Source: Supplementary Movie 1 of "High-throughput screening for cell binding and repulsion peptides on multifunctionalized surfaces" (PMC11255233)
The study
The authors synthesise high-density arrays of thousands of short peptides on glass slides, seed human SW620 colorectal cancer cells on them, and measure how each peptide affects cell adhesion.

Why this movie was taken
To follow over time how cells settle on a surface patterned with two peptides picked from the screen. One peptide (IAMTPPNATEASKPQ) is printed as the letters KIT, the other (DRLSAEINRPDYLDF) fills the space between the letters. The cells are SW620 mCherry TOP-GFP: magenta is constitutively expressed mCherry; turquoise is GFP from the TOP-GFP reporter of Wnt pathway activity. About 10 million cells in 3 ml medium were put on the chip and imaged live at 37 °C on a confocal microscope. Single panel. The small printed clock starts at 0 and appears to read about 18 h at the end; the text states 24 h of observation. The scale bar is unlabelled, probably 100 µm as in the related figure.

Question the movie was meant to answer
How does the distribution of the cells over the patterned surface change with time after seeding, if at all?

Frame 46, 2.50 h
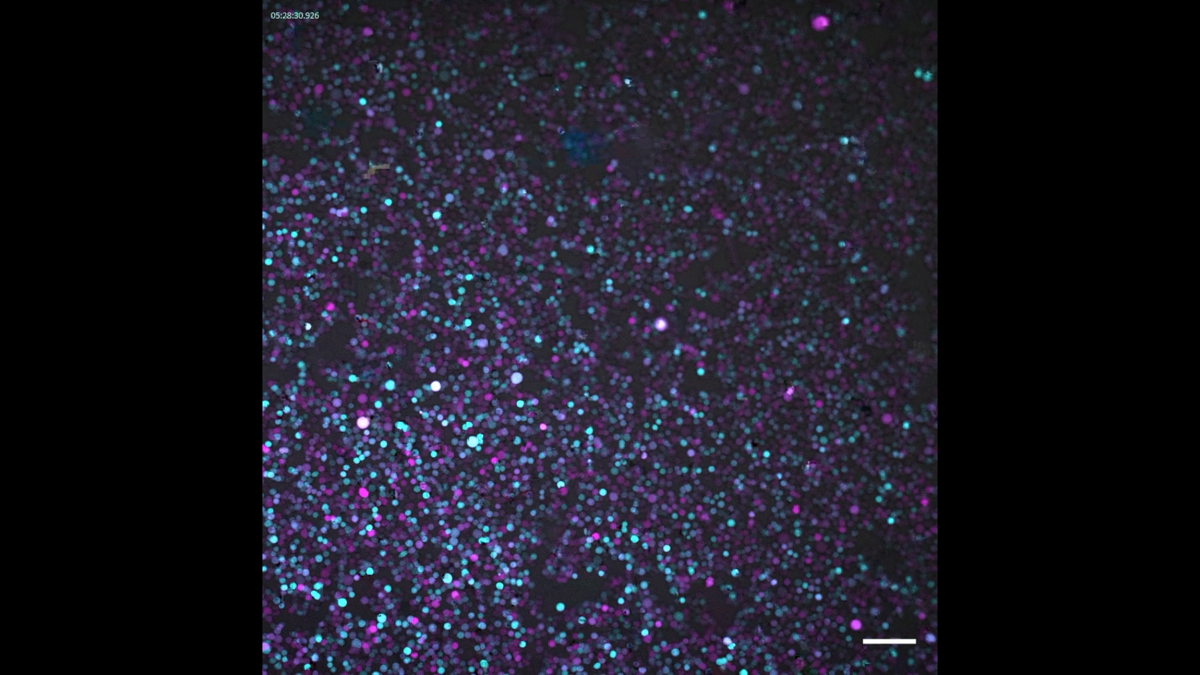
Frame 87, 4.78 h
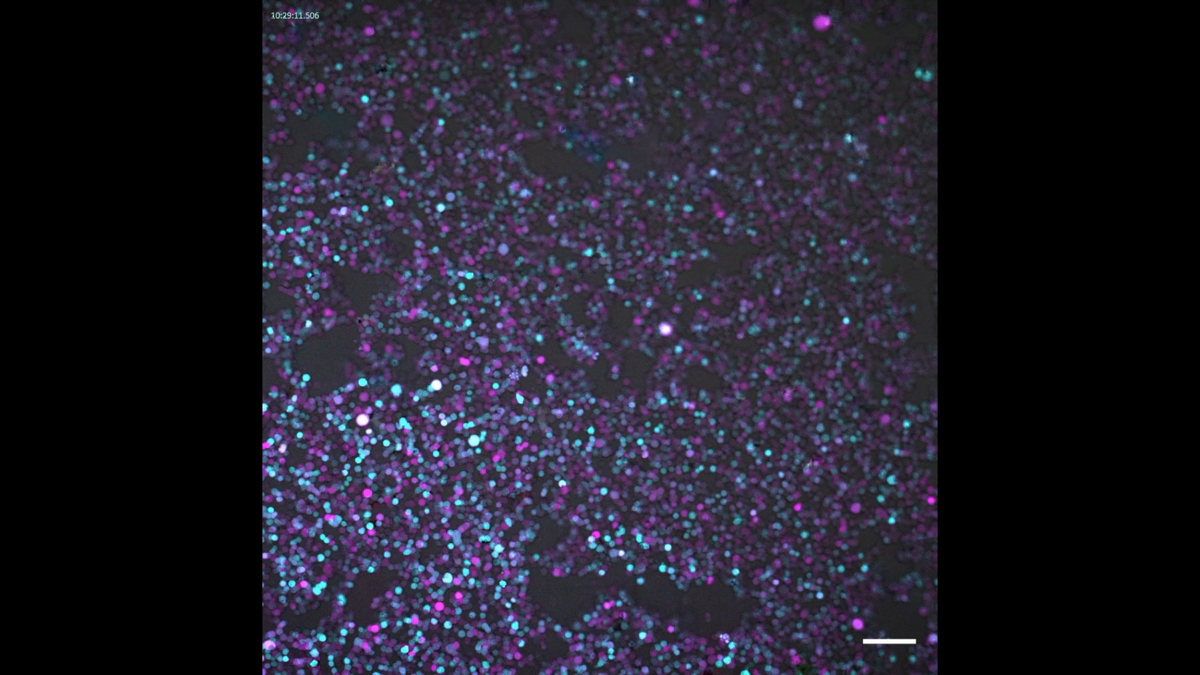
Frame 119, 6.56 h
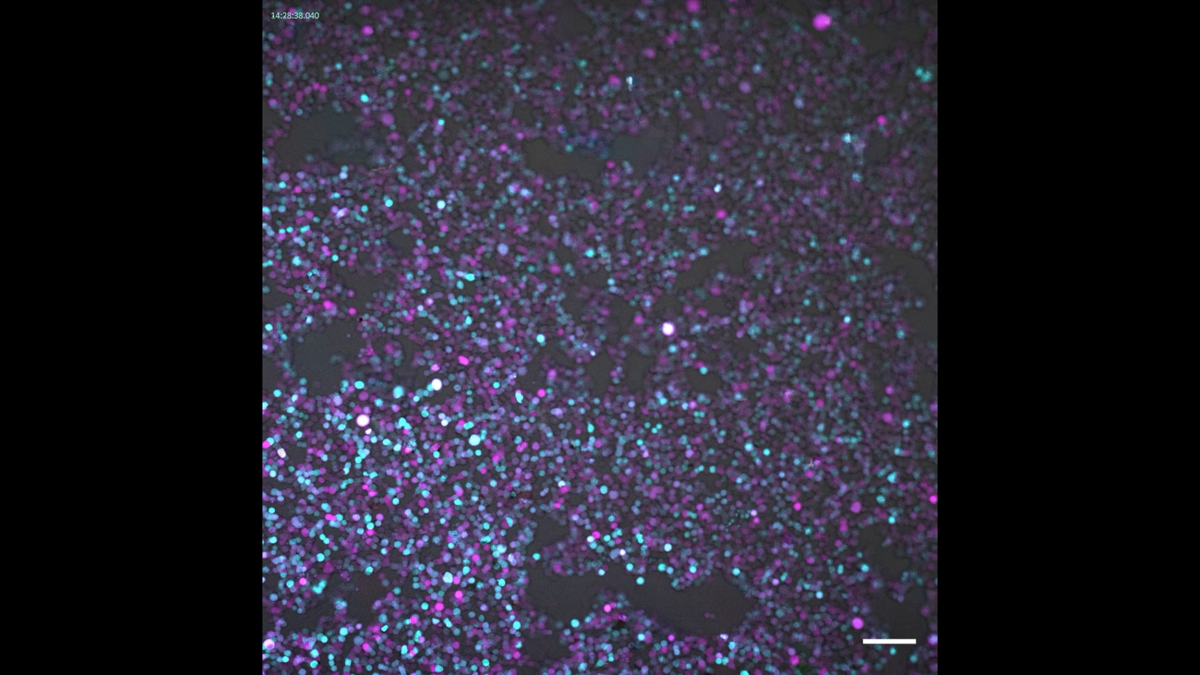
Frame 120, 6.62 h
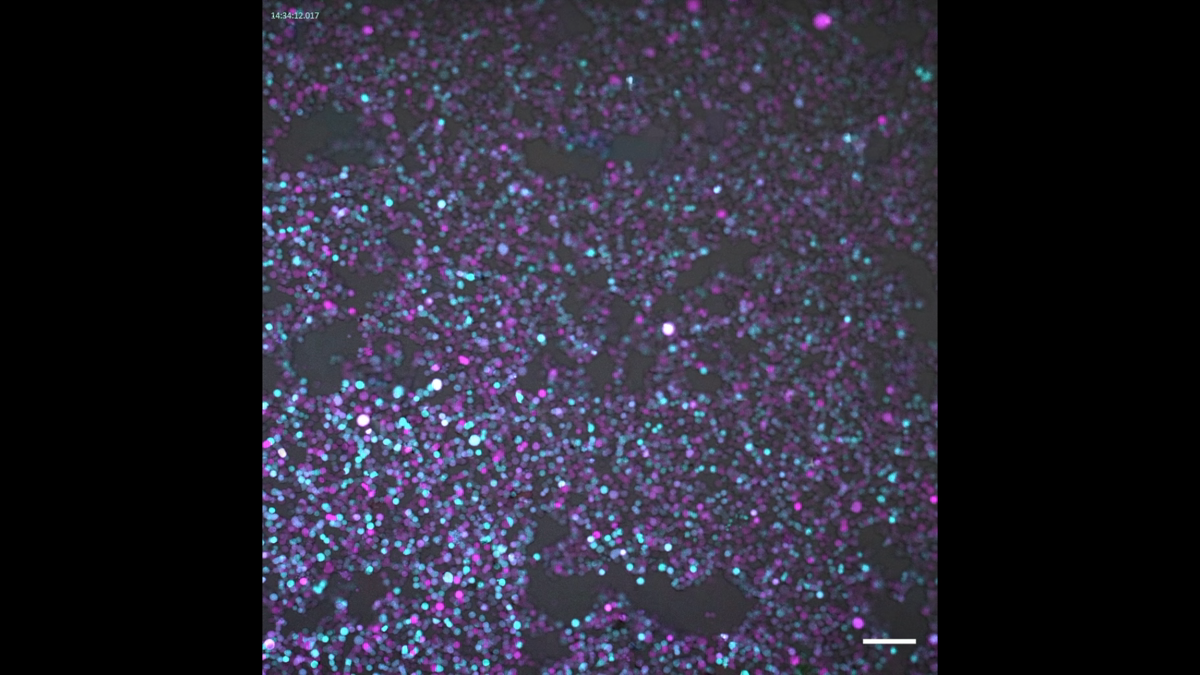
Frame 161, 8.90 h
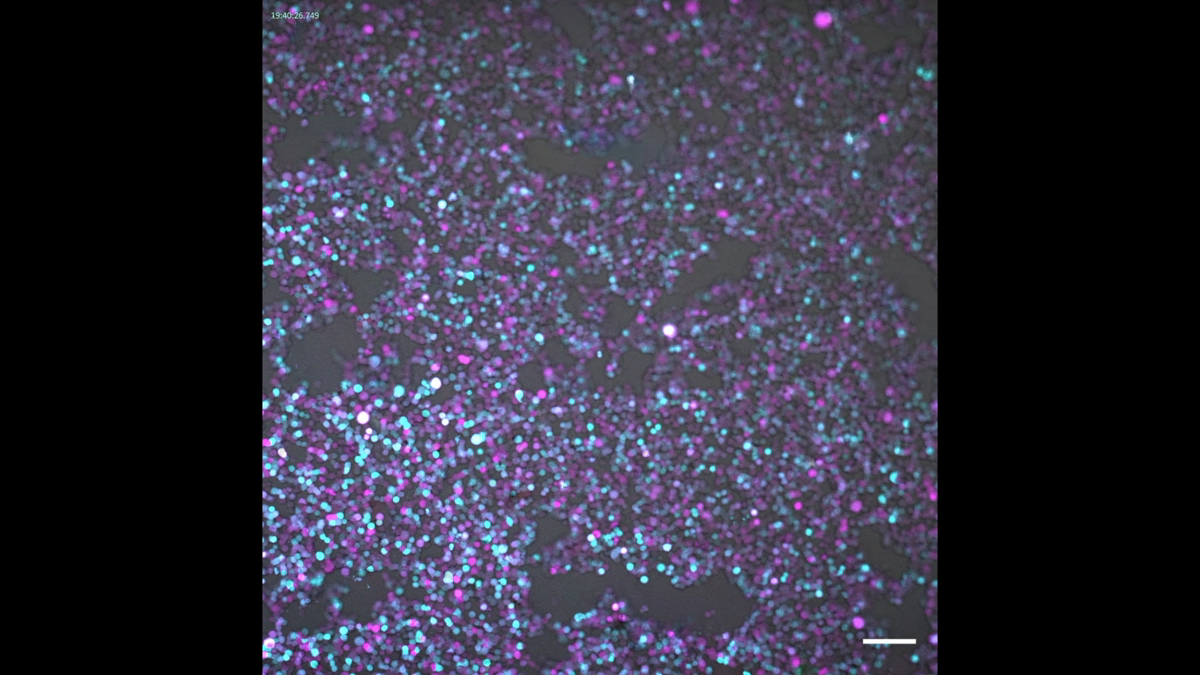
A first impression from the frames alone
Gap opening resembles active dewetting: broad strokes clear first and cleanly, narrow ones stay bridged. Frames: holes start as irregular patches inside strokes, widen, merge, then slow. The broad openings become clean and stable by about 10.5 h on the clock. The K arms and other narrow parts remain crossed by strands that break and re-form for more than a day. Inference: a cohesive, contractile layer on weakly adhesive strips may need a minimum strip width before cortical tension overcomes cell-cell bridging. Two peptides with different grip do not by themselves predict such a width threshold. It would also limit how small a feature a peptide array can report.

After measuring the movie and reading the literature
Letter gaps clear patchily, with no width trend
Gaps do open in the layer of cancer cells over the cell-repellent printed letters, but in the eight strokes that could be measured the wider ones were not seen to empty sooner or more fully, and matched parts of the same letter often ended differently.

What cannot be tested comes first: the claim needs stripes of graded width, and myosin or cadherin block. The movie has neither, and there is no second movie. It does allow clearing to be compared with stroke width, and that comparison finds no trend, with limited power.

The movie shows SW620 cells on letters KIT printed in repellent peptide, over 40 h by the printed clock. Hole opening is real. Gaps form from about 3.5-5.5 h, grow and merge, in 15 of 15 letter elements; 82% of open area lies within letters covering 24% of the field.

I traced the letters from Fig 5b and fitted them to the movie, where they lie on their side. Strokes differ little, 83-127 um. In 8 strokes nearly whole in view, width is unrelated to final openness (rho 0.04, interval -0.69 to 0.72) or first clearing (rho 0.21, p 0.62); six settings agree. Three narrow strokes end at 0.39, 0.20 and 0.47 open, five broad at 0.22-0.61. In the claim's favour, the slowest is a narrow K arm and the fullest opening a broad T stem. But the matched part of that K arm in another copy reaches 0.58 against 0.17.

The reader's 'left-hand gap' is a K stem; the broken central gap is another K stem. Over the same portion they end 0.64 and 0.19 open. Of 9 matched pairs, 4 differ by 0.28-0.45 and 5 agree within 0.10. So position or print quality matters in some copies; which one is untested. Nor is 10.5 h a general end point: both T stems gain 0.16-0.17 later, though the I and T bar hardly change, and the broad I is re-bridged.

Centres are more open than rims, 0.52 against 0.23: cells leaning in from the edge, or mask misfit (inference).

The best account is the authors': clusters leave over hours, some staying because they hold adhesive peptide. The cause is untested. Two measurements do not help it: start density did not predict clearing, and flow showed no net outward movement in strokes, by a method that recovers injected movement but has an unexplained offset elsewhere.

The paper states size independence from 600 um areas and shows lines with two gap widths largely clear. Critical gap size is known in keratinocytes, and dewetting-like holes in other sheets. Only the stroke-by-stroke numbers are new.

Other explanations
1. Active dewetting with a minimum strip width (the claim). For: rounded holes that grow, merge and slow; centres more open than rims; the worst stroke is a narrow K arm. Against: no trend in 8 strokes; two of three narrow strokes open earliest and more than three of five broad ones; another copy of that K arm reaches 0.58 against 0.17 in the matched part; line patterns at 24 h show two gap widths, by eye about twofold, both largely clear. Needed tests (graded stripes, E-cadherin block, blebbistatin) cannot be run. About 6%.
2. Retraction of a cohesive layer without a width rule. For: hole shape and slowing. Against: no net outward flow, with the stated offset. Tension untested. About 30%; overlaps the best explanation.
3. Uneven peptide print quality between copies. Would also give the 4 of 9 mismatches; no peptide map. About 25% as a contributor.
4. Focus or brightness artefact making the gaps. Gaps are plain in raw crops and absent off the letters. About 3%; the dim right side does make the lowest I value (0.15-0.17) unsure.

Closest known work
PMC11255233 (source; opened): same hole formation and left-over clusters, and a statement of size independence opposed to the claim; no kinetics by stroke.
PMC4309897 (opened), nearest outside paper: HaCaT sheets close 100 um non-adherent round gaps always, 150 um about 20% of the time, 200 um never. Same idea of a critical size for contractile bridging; differs in cell type, shape and direction (closing an empty gap).
PMC10008632 (opened): holes in smooth muscle sheets modelled as fracture then active dewetting; uniform substrate, no strip width. It cites Douezan and Brochard-Wyart, Dewetting of cellular monolayers, which I did not open.
PMC8514103 (opened): RAS-driven active dewetting of MCF10A islands, stopped by ROCK or myosin inhibition; no printed pattern.
Left as new: only numbers (clearing per stroke over 40 h, copy-to-copy spread), no new principle.

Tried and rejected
Optical flow: calibrated in a check, but the adhesive-area offset (about -0.2 to -0.3 px per frame with nothing injected) is unexplained, so given little weight. Start density: weak. A check returned nothing; rerun as checks. First clock crop missed the panel; redone in a check. An earlier comparison of whole with partly visible strokes was replaced by matched parts. Searches for width thresholds on peptide arrays and for multicellular bridges found no match.

